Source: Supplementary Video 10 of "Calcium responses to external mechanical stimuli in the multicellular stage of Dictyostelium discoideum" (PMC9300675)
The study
Starved Dictyostelium amoebae aggregate into mounds, which elongate and become migrating multicellular bodies called slugs. The authors image cytosolic calcium with genetically encoded sensors through these stages, and ask what calcium does in slugs and which channels are involved.

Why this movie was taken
It is part of the basic description of calcium in migrating slugs. The cells express the calcium sensor GCaMP6s (green, brighter when calcium rises; tissue thickness can also change brightness). The strain is not named for this movie, but is presumably wild type (AX2). No experimenter-applied stimulus is described. Left panel: DIC (transmitted light); right panel: GCaMP6s fluorescence of the same field, on an epifluorescence microscope. Slugs develop on agar under liquid paraffin. The anterior is regarded as the prestalk region and the posterior as the prespore region; the ends are not labelled in the frames. One frame every 20 s; the printed clock runs from 00:00 to 08:00 (min:s). Scale bar 100 µm.

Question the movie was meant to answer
Does calcium change in a migrating slug, and if so when, where, and alongside what slug behaviour?

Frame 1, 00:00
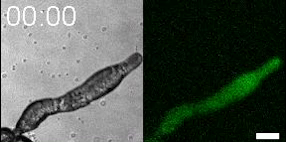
A Dictyostelium slug is a body of many thousands of once-separate amoebae, held together by adhesion and a slime sheath and moving as one. In slugs generally, prestalk cells form the front, whose tip organises movement, and prespore cells fill most of the rest; cAMP signals relayed from the tip are thought to steer the cells, which push forward by actomyosin-driven crawling. Calcium could enter each cell's cytosol through plasma-membrane channels or from internal stores, and pumps would clear it. GCaMP6s reports the balance, so the movie can ask whether calcium rises in bursts, where they begin, how they spread, and whether the slug's advance or shape changes with them.

This slug is already elongated, roughly 600 µm long. Its slender, finger-like free end is probably the prestalk tip, since the opposite end tapers toward rounded masses that may be the mound it came from or neighbouring aggregates. GCaMP6s is moderate and diffuse along the whole body, with no sharp front or isolated flashing cells, which fits a resting level. It is strongest in the swollen region behind the tip, where extra tissue thickness could account for it; the thin tip is also fairly bright, hinting at higher calcium or sensor level there. One frame cannot establish migration or a calcium transient.

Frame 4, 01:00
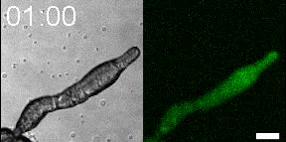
The slug swings its tip sideways more than it travels. Over the minute the finger-like end moves about 30 µm to one side without clearly extending farther from the body, while the rear stays where it joins the rounded masses. Cells in the tip and the shoulder behind it are probably pushing unevenly, turning the front. In slugs generally, the tip often lifts and sweeps like this as it explores. Its sharper outline now would fit a change in tip height, though refocusing could do the same. The neck behind the tip is more distinct and the swelling has a steeper shoulder, perhaps as cells pack up behind a narrow front.

GCaMP6s shows no clear calcium burst or travelling front. The tip and swelling look slightly brighter by 01:00, but this is gradual and small, and thicker tissue or better focus could explain it. So this turning happens at near-resting calcium, at least at 20 s sampling, and does not seem to need a large tissue-wide rise.

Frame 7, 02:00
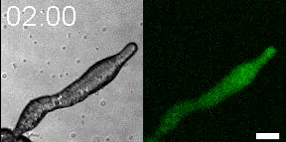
The slug keeps bending its front while its rear stays anchored. The tip swings roughly 20 µm more to the side in small steps, with no net gain in reach, so the cells are still reorienting the front rather than carrying the body forward. The tip also becomes slimmer, and the crease where it met the swelling fades into a smoother shoulder. Cells at the neck are probably rearranging, or the finger is changing its tilt; the tip's altered height in focus could produce part of this. The slug has not thickened or shortened along its length, which argues against a whole-body contraction.

GCaMP6s again shows no burst or travelling front. The swelling stays brightest and the end of the tip remains fairly bright, with only small fluctuations between frames. Two minutes of turning have therefore passed without a tissue-wide calcium rise. Brief flashes in single cells could still be missed, because 20 s sampling and widefield blur would hide them.

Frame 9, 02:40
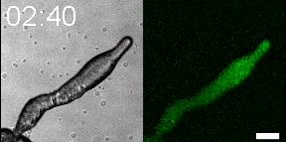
The slug turns its front faster while its rear stays anchored. The finger-like end swings about 35 µm to the same side in 40 s, slightly more of it in the second half, after covering only about 20 µm in the previous minute. The shoulder behind it shifts the same way by a smaller amount, so cells in the swelling seem to take part in the bend and the tip is not simply hinging at the neck. Uneven crawling or actomyosin tension between the two flanks could produce this, though the frames do not resolve individual cell movements. The finger stays slim and looks slightly longer, perhaps from cells feeding into it or from a change in tilt, but the slug as a whole gains little reach.

GCaMP6s keeps its earlier pattern, brightest in the swelling and fairly bright at the tip, with no burst or travelling front. Even the faster swing therefore occurs without a detectable tissue-wide calcium rise, while small or brief local signals remain possible.

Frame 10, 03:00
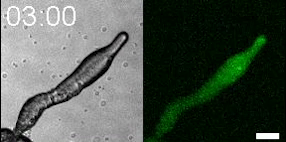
The slug keeps turning its front to the same side, now at its fastest so far. The tip swings about 25 µm in 20 s and gains only a few micrometres of reach. The swelling shifts the same way by a smaller amount, and textured patches near its rear go with it, while the hindmost segment stays almost fixed. The bend is therefore spread along the front half, with the rear probably acting as an anchor. Cells on the two flanks may be pulling or crawling unequally, although the slug could also be pivoting passively as its lifted tip slides through the oil. The finger keeps its width, so there is no sign that it is being squeezed.

GCaMP6s still shows no travelling front. The swelling looks slightly brighter, and a small spot stands out near its front; this could be one cell or a small group raising calcium, but a single frame cannot separate that from noise or a brightly expressing cell coming into focus.

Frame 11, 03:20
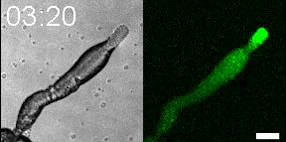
The tip cells now raise their calcium together, the first clear burst of the movie. GCaMP6s goes from moderate to saturated across roughly the last 80 µm of the finger within one 20 s interval, then falls off through the neck. The front of the swelling brightens only about 10%, with a few speckles, and glow from the tip could explain part of that. The signal has therefore probably begun in the prestalk tip and not at the small spot seen earlier.

The tip changes shape in the same interval: it broadens, loses its dark refractile outline, turns grainy and reaches about 25 µm farther forward. It has probably come down and flattened against a surface, most likely the agar, while the body behind it swings on by about 20 µm and a fold sharpens on one flank behind the swelling. Flattening would thin the tissue, so thickness cannot explain the brightening, and refocusing alone is unlikely to explain so large and local a rise. Contact may stretch tip membranes and open mechanosensitive channels, admitting calcium, with stores possibly contributing. In a second slug from this study, a patch of the posterior takes on the same grainy look and bursts in just that patch; in a third, a micropipette touching the tip starts a burst while the tip keeps its outline. These favour contact as the trigger, although sampling here cannot order contact and calcium, so a rise that made the tip spread is not excluded.

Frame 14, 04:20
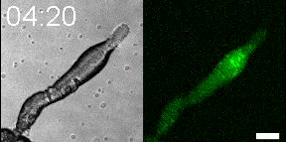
The tip's calcium rise spreads backward as a wave. By 03:40 GCaMP6s is saturated through the neck and into the front of the swelling, ending at a sharp rear edge about 125 µm behind the 03:20 edge, an average of just over 6 µm/s and faster if it stopped before 03:40. The outermost tip is already dimming, so cells fire and recover in sequence. By 04:00 most of the tip has recovered, while cells at the front of the swelling keep a fading signal that stays put through 04:20. Further back there is at most a faint brightening, so the strong wave stalls about a third of the way along the slug, possibly near the prestalk-prespore boundary.

This order confirms a tip origin. A sharp edge suggests each cell triggers its neighbours, perhaps through a diffusible signal or by mechanical pull, before pumps clear the calcium. Ordinary cAMP relay is not an easy match: in slugs cAMP waves travel at about 200 µm/min, near 3 µm/s, and continue through the prespore zone (PMC6478855), whereas this wave is roughly twice as fast and stops.

The tip stays flattened and gains only a few micrometres, with no visible contraction. Its signal falls despite continued apparent contact, so any contact trigger is transient. Its final dimness probably reflects thinner tissue.

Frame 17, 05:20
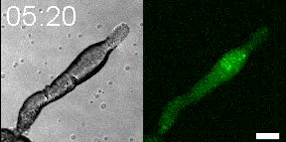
The tissue behind the held tip gives a sudden jerk, then the slug settles into a pause. Between 04:20 and 04:40 the body behind the neck shifts about 10 µm sideways, in the direction of the earlier turn, while the flattened tip holds its position. In the same 20 s the bright GCaMP6s patch in the swelling jumps some 20-25 µm toward the rear. The texture of the swelling seen in transmitted light appears to shift with it, so the calcium-loaded cells were probably carried back inside the sheath as strain between the pinned tip and anchored rear was released. Some further short spread of calcium into new cells cannot be excluded. After 04:40 this tissue hardly moves.

No second calcium wave starts, although the jerk deforms the swelling. GCaMP6s stays low in the tip and neck, so the tip's continued apparent contact does not restart it. Cells in the displaced patch remain brighter than their neighbours, and the signal becomes more speckled. One spot on the front flank persists from 04:40 to 05:20; slow clearance, repeated uptake or high sensor expression could each explain it.

Behind the swelling, a crease that mainly marked one flank now reaches farther across the body, and the swelling looks slightly fuller. Compression may be folding the sheath and outer cells there, with no calcium rise at the fold.

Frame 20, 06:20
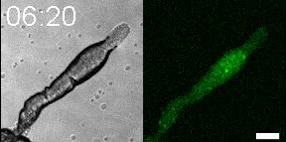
Cells in the front half of the swelling finish returning toward resting calcium while the slug stays paused. Their bright GCaMP6s patch fades step by step, leaving a more even glow by 06:20. The swelling does not thin to match, and the tip does not dim alongside it, so neither thickness nor bleaching explains the fade well. This supports reading part of the earlier lasting glow as a slow calcium tail: these cells took roughly two minutes to recover, whereas most of the tip's fall was over within about 40 s of its burst, perhaps through weaker pumping or continued entry in the swelling. A spot in the middle of the swelling and another on its front flank persist, so they may be strongly expressing cells or cells holding calcium high.

The tip gains no ground, but the swelling keeps broadening by a few micrometres, most clearly toward its rear, and the crease behind it creeps toward the anchor. The hindmost segment becomes more notched near its attachment, although most of it is no thinner yet. Cells there are probably still moving forward and packing in behind the held tip, leaving the sheath to wrinkle; stretching fits poorly because the segment is shortening. No calcium wave accompanies this, so the body reshapes at near-resting calcium.

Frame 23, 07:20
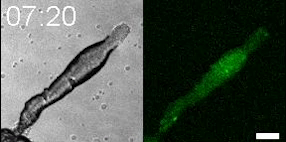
The slug stays paused after its single wave, and calcium activity is now limited to small spots. The tip remains flattened and gains no ground, and the bulk GCaMP6s signal in the swelling eases slightly further, so no second tissue-wide rise has begun four minutes after the burst.

In the rear, a spot on one flank lasts until 07:00 and is gone by 07:20, while another appears on the opposite flank at 07:00 and brightens. These could be single cells raising and clearing calcium independently, which suggests that a local rise there does not recruit its neighbours as the tip's rise did. Cells moving through focus remain an alternative, because the grainy texture in this segment also rearranges. The hindmost segment slims by a further 2-4 µm and straightens slightly, while the rear of the swelling widens by about 5 µm, which fits cells still moving forward into the swelling. Both creases hold.

The spot on the swelling's front flank fades by 07:20, favouring a slow calcium recovery or a shift in focus over steady high expression. The mid-swelling spot persists, so high expression remains plausible there.

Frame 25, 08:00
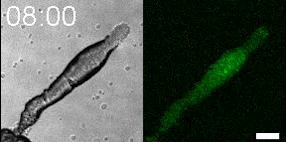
The slug ends the movie still paused, with its calcium near resting after a single wave. The tip stays flattened and gains no ground, and neither it nor the swelling starts another rise; the swelling ends slightly dimmer than before the burst. The bright spot on the rear flank weakens by 07:40 and is gone by 08:00, without spreading. This brief rise and fall fits a single cell or small group raising and clearing calcium, though movement through focus is still possible. The mid-swelling spot is fainter but remains, so its cause is unsettled.

In the rear, the texture turns coarser and the outline near the attachment more notched, with no matching calcium rise. Since 03:20 the rear of the swelling has widened from about 95 to 110 µm while the hindmost segment has slimmed from about 86 to 78 µm. Cells have probably moved forward inside the wrinkling sheath and packed behind a tip that does not advance.

Across the movie, turning and this internal redistribution proceed near resting calcium, while the only large burst coincides with tip flattening. That links calcium to a change at the tip, probably contact, but one event cannot establish cause, and the slug makes little net advance with which to test a role in migration.

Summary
A slug is a cooperative of crawling amoebae, and its prestalk tip, probably the free end here, organises movement. Each cell's cytosolic calcium reflects entry and store release set against pumping, and GCaMP6s reports the balance. From 00:00 to 03:00 the slug swung its slender tip sideways, at increasing speed in the last minute, while its rear stayed anchored and calcium stayed near its starting level. At 03:20 the tip cells raised calcium together, in the same 20 s interval in which the tip broadened and apparently flattened onto a surface, most likely the agar. By 03:40 the rise had spread backward through the neck into the front of the swelling, at just over 6 µm/s on average, and then largely stalled about a third of the way along the slug. Tip cells had mostly recovered by 04:00, whereas cells in the swelling took about two minutes or more, to about 06:20 in the last patch. Between 04:20 and 04:40 the tissue behind the held tip jerked sideways, and the bright patch shifted 20-25 µm rearward, without setting off a new wave. The slug then paused. Only small, non-spreading spots followed, while the swelling slowly broadened and the rear slimmed and creased, probably as cells packed in behind the held tip. No second wave came by 08:00.

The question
Yes, calcium changes in this slug, but the movie answers the question only partly. When and where are clear: one burst fills the tip at 03:20, having been absent at 03:00, and reaches the front of the swelling at 03:40. The tip has mostly recovered by 04:00. The accompanying behaviour is the end of the tip's swing and its apparent flattening. Turning before 03:20 and reshaping afterward proceed without a large rise. At 20 s sampling this movie cannot order contact and calcium. Companion movies from the study favour contact first: a posterior patch that takes on the same flattened look bursts in just that patch, and a micropipette touch starts a burst in a tip that keeps its outline. A role in migration stays untested here, because the slug barely advances. Smaller rises may also have been missed: another, migrating slug in the study, imaged with the higher-affinity sensor YC-Nano15 (PMC4264150), shows two brief waves in 20 min that begin in its front half and reach its rear.

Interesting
The wave largely stops in the front of the swelling, possibly at the prestalk-prespore boundary. Rear cells are not simply unable to fire, because in companion movies touching the rear evokes a burst there, which also stays local. Spread itself may be limited, perhaps by a signal that fades with distance or by weaker coupling. The stall is clear; the boundary is a guess. cAMP waves in slugs are slower, about 200 µm/min, and cross the prespore zone (PMC6478855), so plain cAMP relay fits poorly. Imaging calcium and cAMP together with a prestalk reporter would test this.

Recovery takes under a minute for most of the tip but about two minutes in the swelling. Swelling cells may pump calcium more weakly or admit it for longer. The micropipette-touched tip in the companion movie likewise recovers from the front backward, partly because its front fired first. I am moderately sure of the difference, though sensor saturation, thickness and the rearward shift of the patch blur it. Faster ratiometric imaging, with pumps or entry blocked, would help.

The tip keeps its apparent contact but does not fire again, and neither the 04:40 jerk nor the late rear spots start a wave. In the companion movie a pipette left in place also evokes only one burst. The tissue may respond to the onset of contact and then adapt or become refractory. Confidence is low to moderate, because contact here is inferred and the spots could be cells moving through focus. Repeated controlled touches of varying area and interval, imaged confocally, would separate adaptation from refractoriness.

